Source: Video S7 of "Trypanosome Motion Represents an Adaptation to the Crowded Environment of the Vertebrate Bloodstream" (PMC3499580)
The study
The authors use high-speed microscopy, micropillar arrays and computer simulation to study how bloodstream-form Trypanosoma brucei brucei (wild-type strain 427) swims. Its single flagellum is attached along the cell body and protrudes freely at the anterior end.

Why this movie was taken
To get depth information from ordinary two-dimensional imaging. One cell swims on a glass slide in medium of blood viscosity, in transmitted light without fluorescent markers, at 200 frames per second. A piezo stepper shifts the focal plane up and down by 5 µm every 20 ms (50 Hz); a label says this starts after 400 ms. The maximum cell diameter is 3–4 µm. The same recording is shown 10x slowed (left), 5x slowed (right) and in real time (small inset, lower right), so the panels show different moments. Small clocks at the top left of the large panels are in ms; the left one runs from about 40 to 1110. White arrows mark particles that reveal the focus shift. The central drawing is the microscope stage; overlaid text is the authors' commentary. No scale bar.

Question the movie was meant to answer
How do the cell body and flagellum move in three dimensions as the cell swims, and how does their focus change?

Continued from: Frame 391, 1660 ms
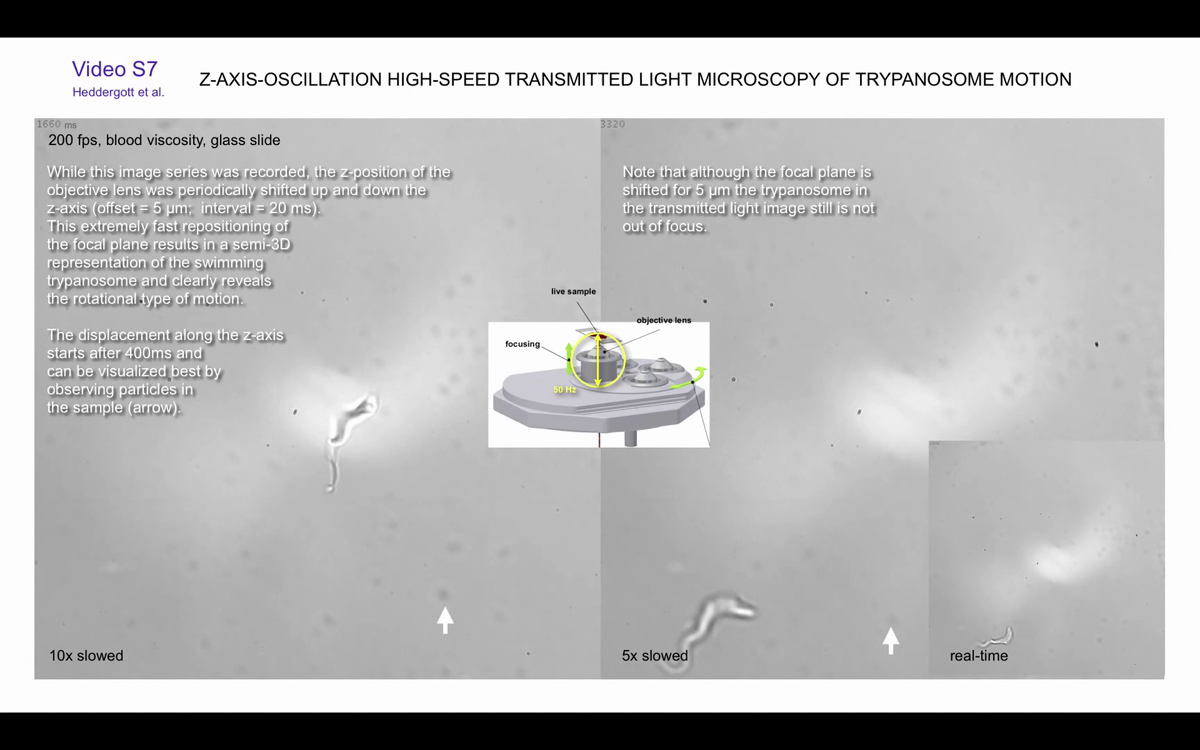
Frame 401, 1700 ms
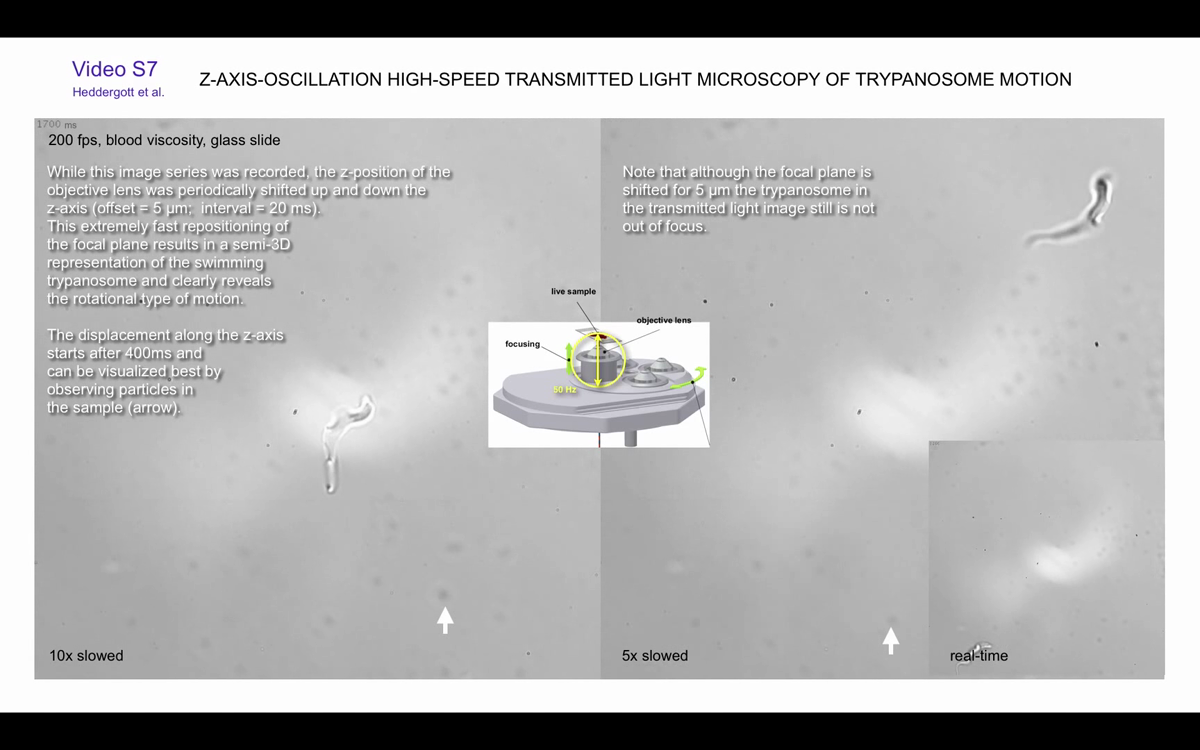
The trypanosome's beat now seems to turn edge-on, so its flagellum looks straighter while it keeps beating. The tip loses its sideways hook by about 1685 ms, leaving the distal front straight and slim with a closed, parallel-edged outline; sideways bending is at a low point near 1690 ms, as it was near 1310 and 1040 ms. Meanwhile the wedge-shaped posterior becomes more rounded and hooked. The marker particles pass in and out of focus about once every 62 ms on the clock, so focus differs between 1660 and 1700 ms and may alter outlines, but it cannot by itself straighten a hook. The cell gains almost nothing in these 40 ms, little more than half a beat.

The slower curve seems to change in steps: the J-shape persists for more than 400 ms, switches to an arch within tens of milliseconds, then stays arched through about 3385 ms. This fits a roll of uneven speed, or some active bending, within a cycle that still averages about 680 ms. Near 3365 ms, a bright spot marks the bend, perhaps a fold in depth. Handedness remains unresolved.

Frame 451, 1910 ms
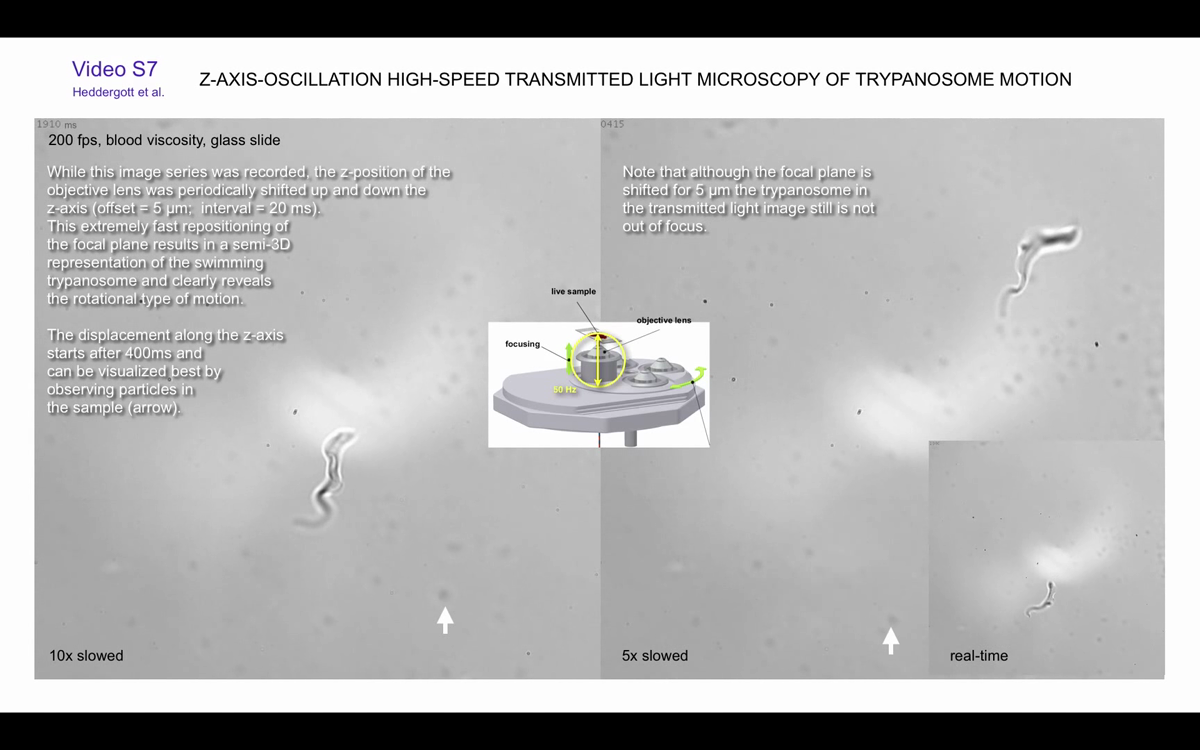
The trypanosome straightens its overall posture between 1700 and 1910 ms: it stays arched until about 1870 ms, then the posterior that met the front at an elbow swings nearly into line with it. The thin front changes faster, from straight to side-curved by about 1770–1840 ms, then tightly sinuous, as its beat turns side-on again and fresh bends pass back from the tip. The cell gains about a third of a length, so the stall to 1700 ms was brief and probably part of one beat.

The 5x view has restarted, replaying the opening with focus fixed until 400 ms. Early on, the cell is J-shaped, with its posterior upright and its front reaching sideways. It straightens by about 210–275 ms and becomes an arch by 350–415 ms, while the posterior passes from forked to compact to a broad bar. Refocusing cannot explain this curvature reversal, and the straighter intermediate fits a roll. Half a turn in roughly 300 ms agrees with the 600–700 ms estimate, although active bending could mimic it. Handedness remains unresolved.

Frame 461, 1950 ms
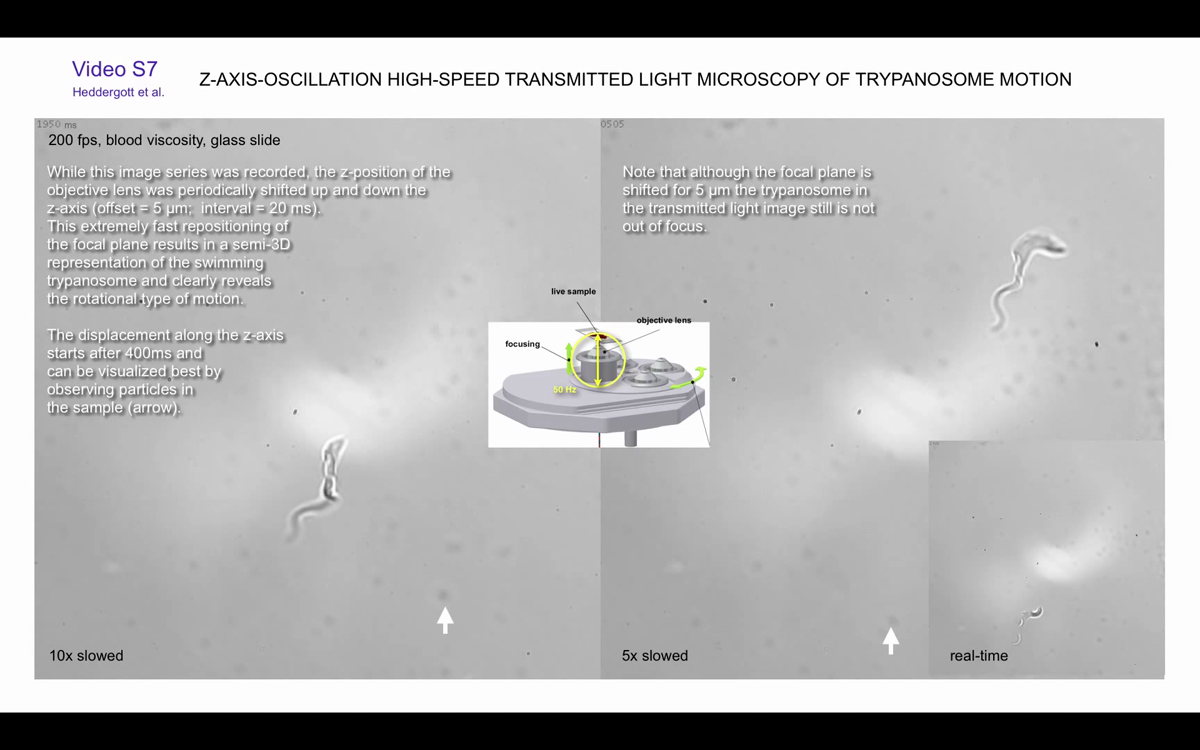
The trypanosome's flagellar wave can be followed closely here, running from the anterior tip toward the posterior. Around 465 ms the free tip hooks sideways. By 485 ms that bend lies farther back and the tip has turned forward, and by 505 ms it has moved farther toward the thicker part of the body, with a fresh curve forming at the tip. These views are about a third of a beat apart, and also a third of a refocusing cycle, so sharpness changes between them, but a steady backward shift of a bend is not a focus effect, and the same wave ran before refocusing began. The later stretch agrees: from 1910 to 1950 ms, a bend near the front moves into the mid-body and darkens while the tip turns forward.

The bend travels backward roughly 0.3 of a cell length in 40 ms, while the cell advances only about 0.05. Dynein-driven bends passing rearward probably push fluid back and pull the cell forward. Meanwhile the bar-like posterior becomes curved and more clearly outlined; turning or bending could cause the curve, and refocusing may affect the outline. Handedness remains unresolved.

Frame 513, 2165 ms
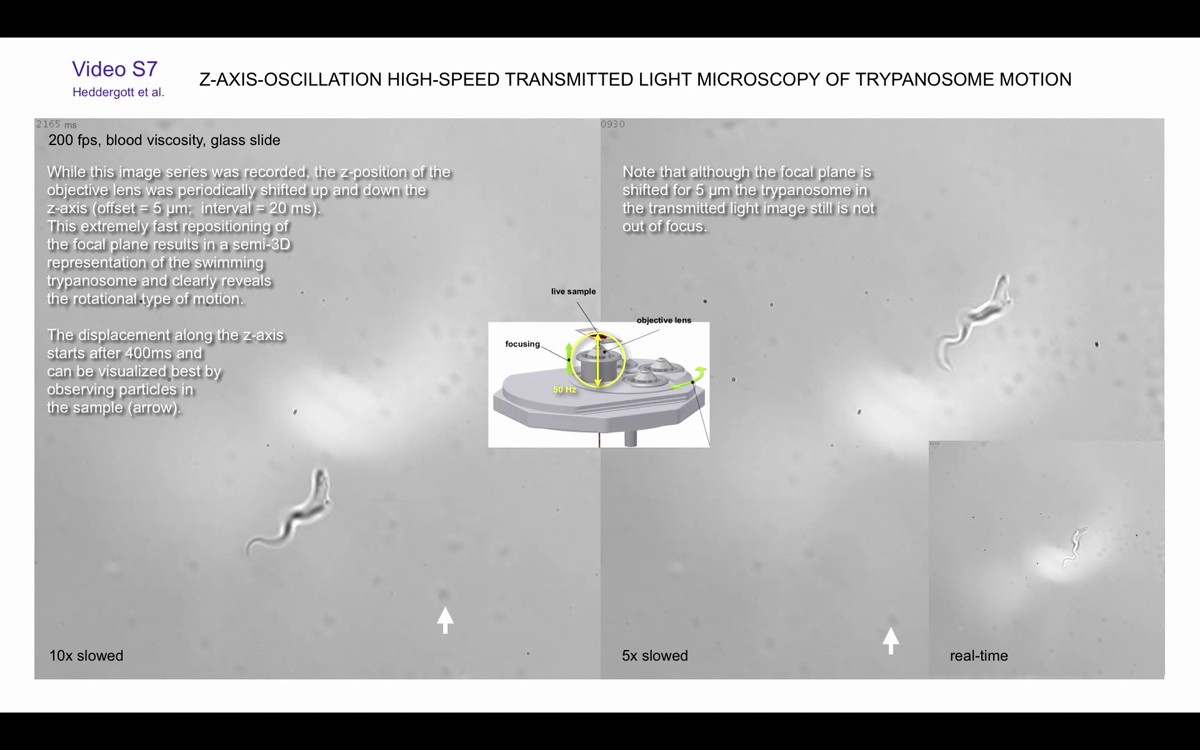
The trypanosome completes a cycle of posture that fits a slow roll. Through about 575 ms the posterior still lies crosswise to the front, as in the earlier arch; by about 715 ms it has swung nearly into line, and by 785–850 ms it stands upright while the front reaches sideways, restoring the opening J-shape. J to arch and back again takes roughly 600–700 ms, supporting that estimate for one turn, though not an even speed; active bending could still contribute.

The front probably bends in depth too. Near 715 ms it looks straight and ends in a dark spot, as a tip curled along the viewing axis would; by 785 ms it is a wide sideways hook. Likewise, the rounded, dark posterior end becomes narrow and pointed by 920 ms. Refocusing affects the darkness, less so the shapes.

From 1950 to 2165 ms the front repeatedly straightens and curves beneath an upright posterior, and the cell gains about a third of a length, its usual pace. Handedness remains unresolved.

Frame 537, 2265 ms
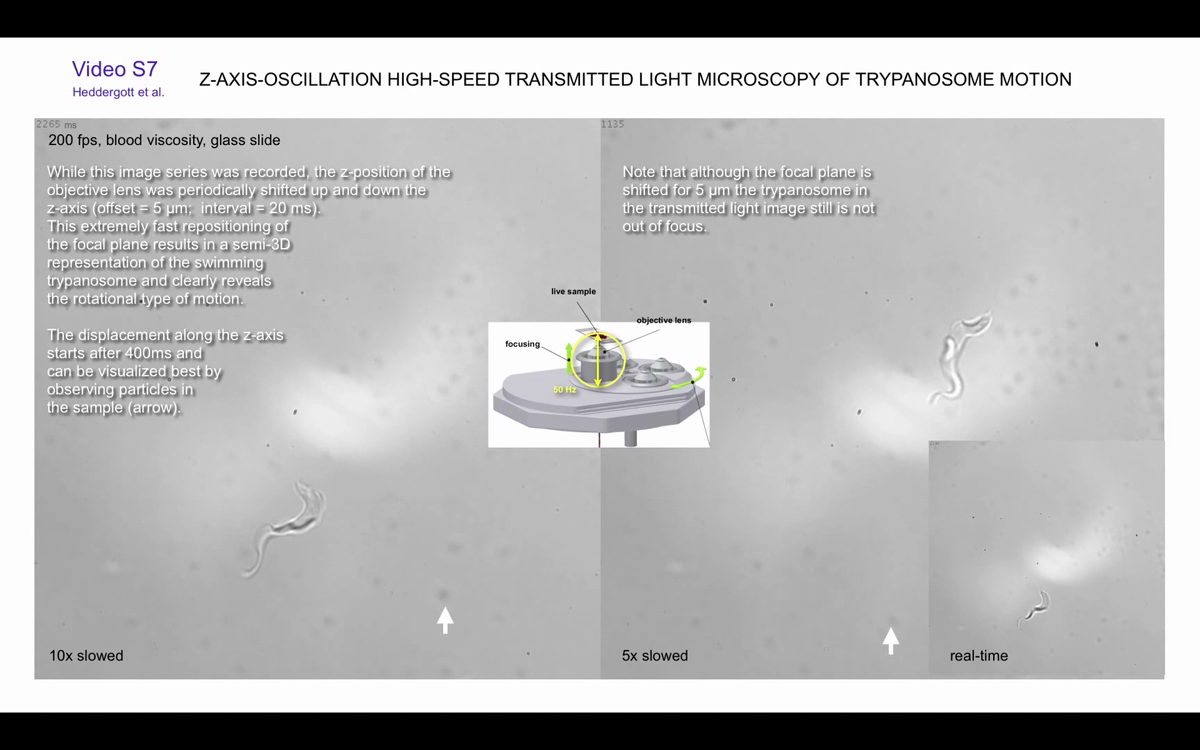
The trypanosome's flagellum completes about one and a half beats here, and views closer together than a beat now make its rhythm clearer. The free tip's hook turns forward by about 2180 ms, swings into a wide sideways curve near 2215 ms, then repeats this order: the shapes at 2165, 2180 and 2200 ms return near 2230, 2250 and 2265 ms. That gives about 65 ms per beat, or 15 beats per second, supporting the earlier estimate. The deep bend behind the tip at 2215 ms seems to reach the body by 2230 ms, again fitting a tip-to-base wave.

The posterior changes more slowly and without repeating, from a narrow upright shaft to a broad, hooked wedge, as a flattened or folded end rolling into view would. Refocusing alters its contrast but is unlikely to explain this broadening. The cell gains only about 0.1 length per beat, so thrust remains drag-limited. From 920 to 1135 ms, its J-shape becomes more arch-like, consistent with continued rolling; handedness remains unresolved.

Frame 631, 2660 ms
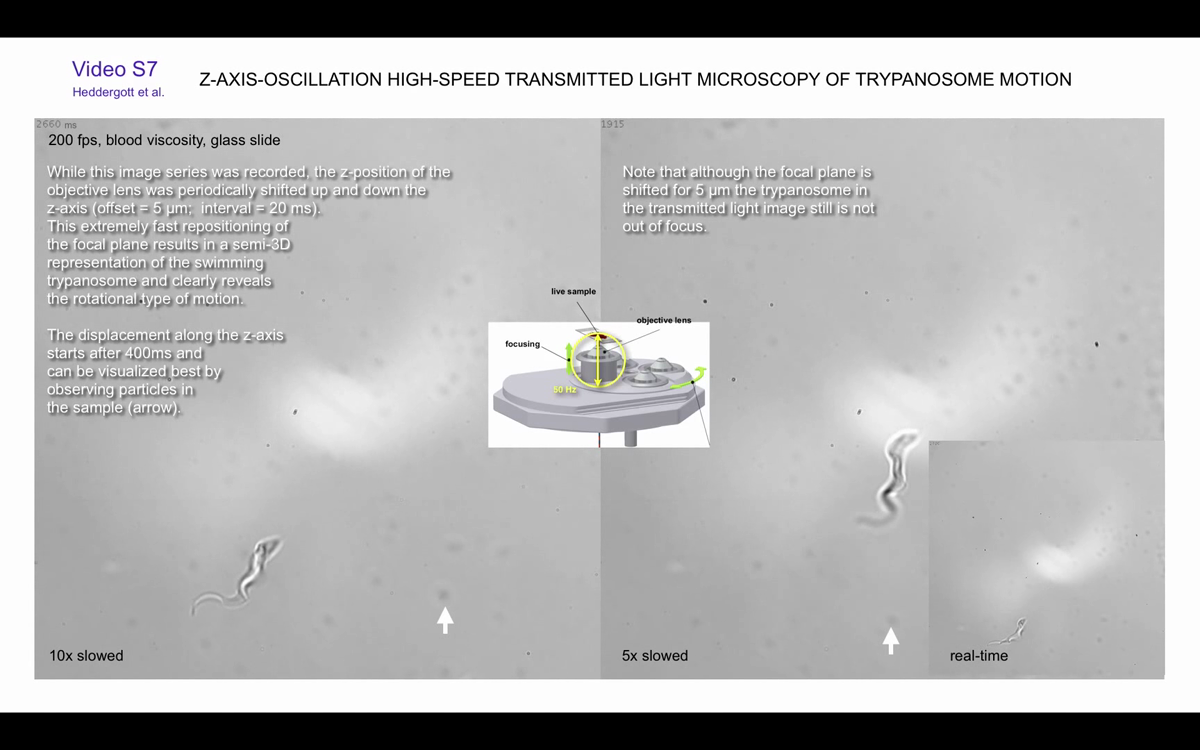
The trypanosome keeps rolling while it swims, at roughly one turn every 650–700 ms. The faster view shows it arched through about 1260 ms, J-shaped with an upright posterior from 1345 to 1600 ms, arched again from 1710 to 1870 ms, and by 1915 ms straightened, with the posterior nearly in line and not yet a J. The slower view continues the series: a J until about 2330 ms, an arch from about 2400 to 2580 ms, some 690 ms after the previous one began, then straightening by 2660 ms. Sideways beating shrinks near 2385 ms, as the J gives way to the arch, and is widest near 2565 ms, as a roughly flat beat turning from edge-on to face-on would look.

The cell also tilts through depth. Near 2395–2460 ms, its compact, dark posterior and thin front are joined by a neck that almost disappears, then the outline is continuous again by 2530 ms; a transparent segment probably loses contrast as it nears focus. At 1915 ms the front is blurred and the posterior sharply edged, so their depths probably differ.

From 2265 to 2660 ms the cell gains roughly 0.6 length, so propulsion stays steady at about 0.1 length per beat through these poses. Handedness remains unresolved.

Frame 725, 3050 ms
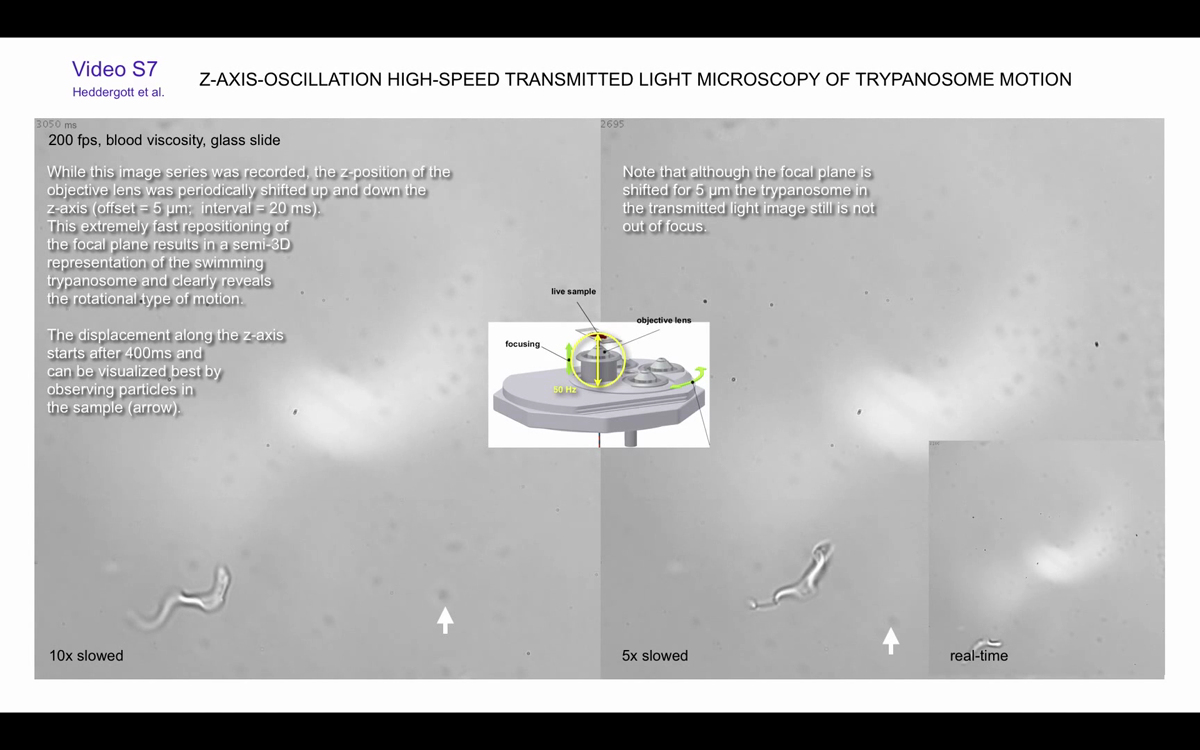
The trypanosome's flagellum keeps beating within a posture that now changes slowly. From about 2790 to 3050 ms its posterior stays upright and its front reaches sideways. These views are nominally 65 ms apart, close to both one beat and one refocusing cycle, so they largely freeze both and bring out the slower posture. The J began near 2690 ms and has lasted more than 350 ms, longer than the preceding arch of about 200 ms.

The cycle as a whole remains fairly regular. In the replay the cell is J-shaped from about 2020 to 2330 ms, arched from about 2400 to 2580 ms, and J-shaped again by 2695 ms, so the J returns after roughly 670 ms. Rolling probably slows in the J and speeds through the arch, though a tilted axis or active bending could add to this.

The rear half of the cell is now mostly bright-centred, whereas before about 2500 ms it was mostly dark-centred. This outlasts many refocusing cycles, so the cell has probably drifted in depth. It gains almost half a length from 2660 to 3050 ms as its course curves gently, so propulsion continues while the posture holds. At 3050 ms the blurred tip and sharp posterior suggest different depths. Handedness remains unresolved.

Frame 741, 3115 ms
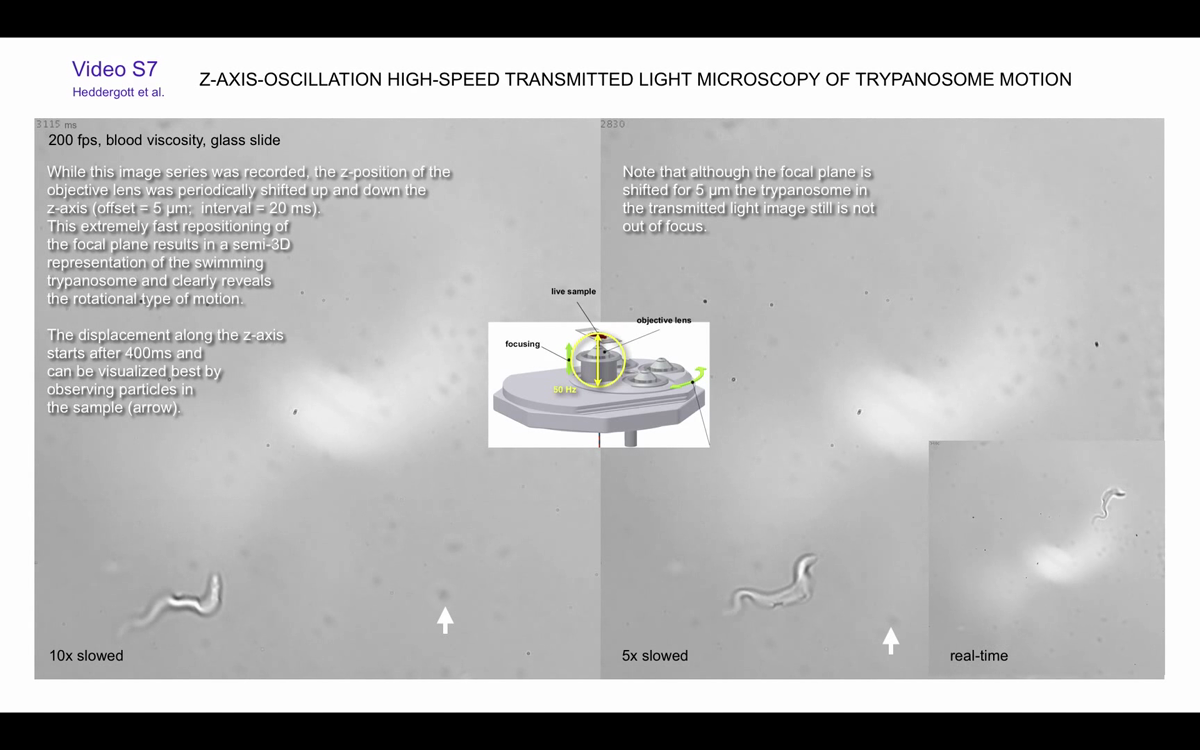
The trypanosome's free flagellum probably beats through depth here, because its beat has turned edge-on, so much of the motion is hidden from a flat view. Near 2690 ms the front ends in a compact knob, as a tip pointing along the viewing axis would. By about 2730 ms it lies thin and straight, near 2740–2765 ms the knob returns, and by 2805–2820 ms the front opens into a broad sideways hook. The knob recurs after about 50–70 ms, close to one beat; the refocusing cycle is about 62 ms, so focus could help to set when the knob looks sharp. Focus does not explain the straight front or its later opening. In another cell from this study, similar knobs and straight fronts appear twice per turn, as its beat turns edge-on.

The posterior stays upright from about 2740 ms, but its end changes from a looped outline to a narrow shaft and then a small hook. It may be twisting locally while the overall J-shape persists. From 3050 to 3115 ms, about one beat, the sinuous front becomes a straighter diagonal and the cell gains less than 0.1 length, as expected of drag-limited propulsion. Handedness remains unresolved.

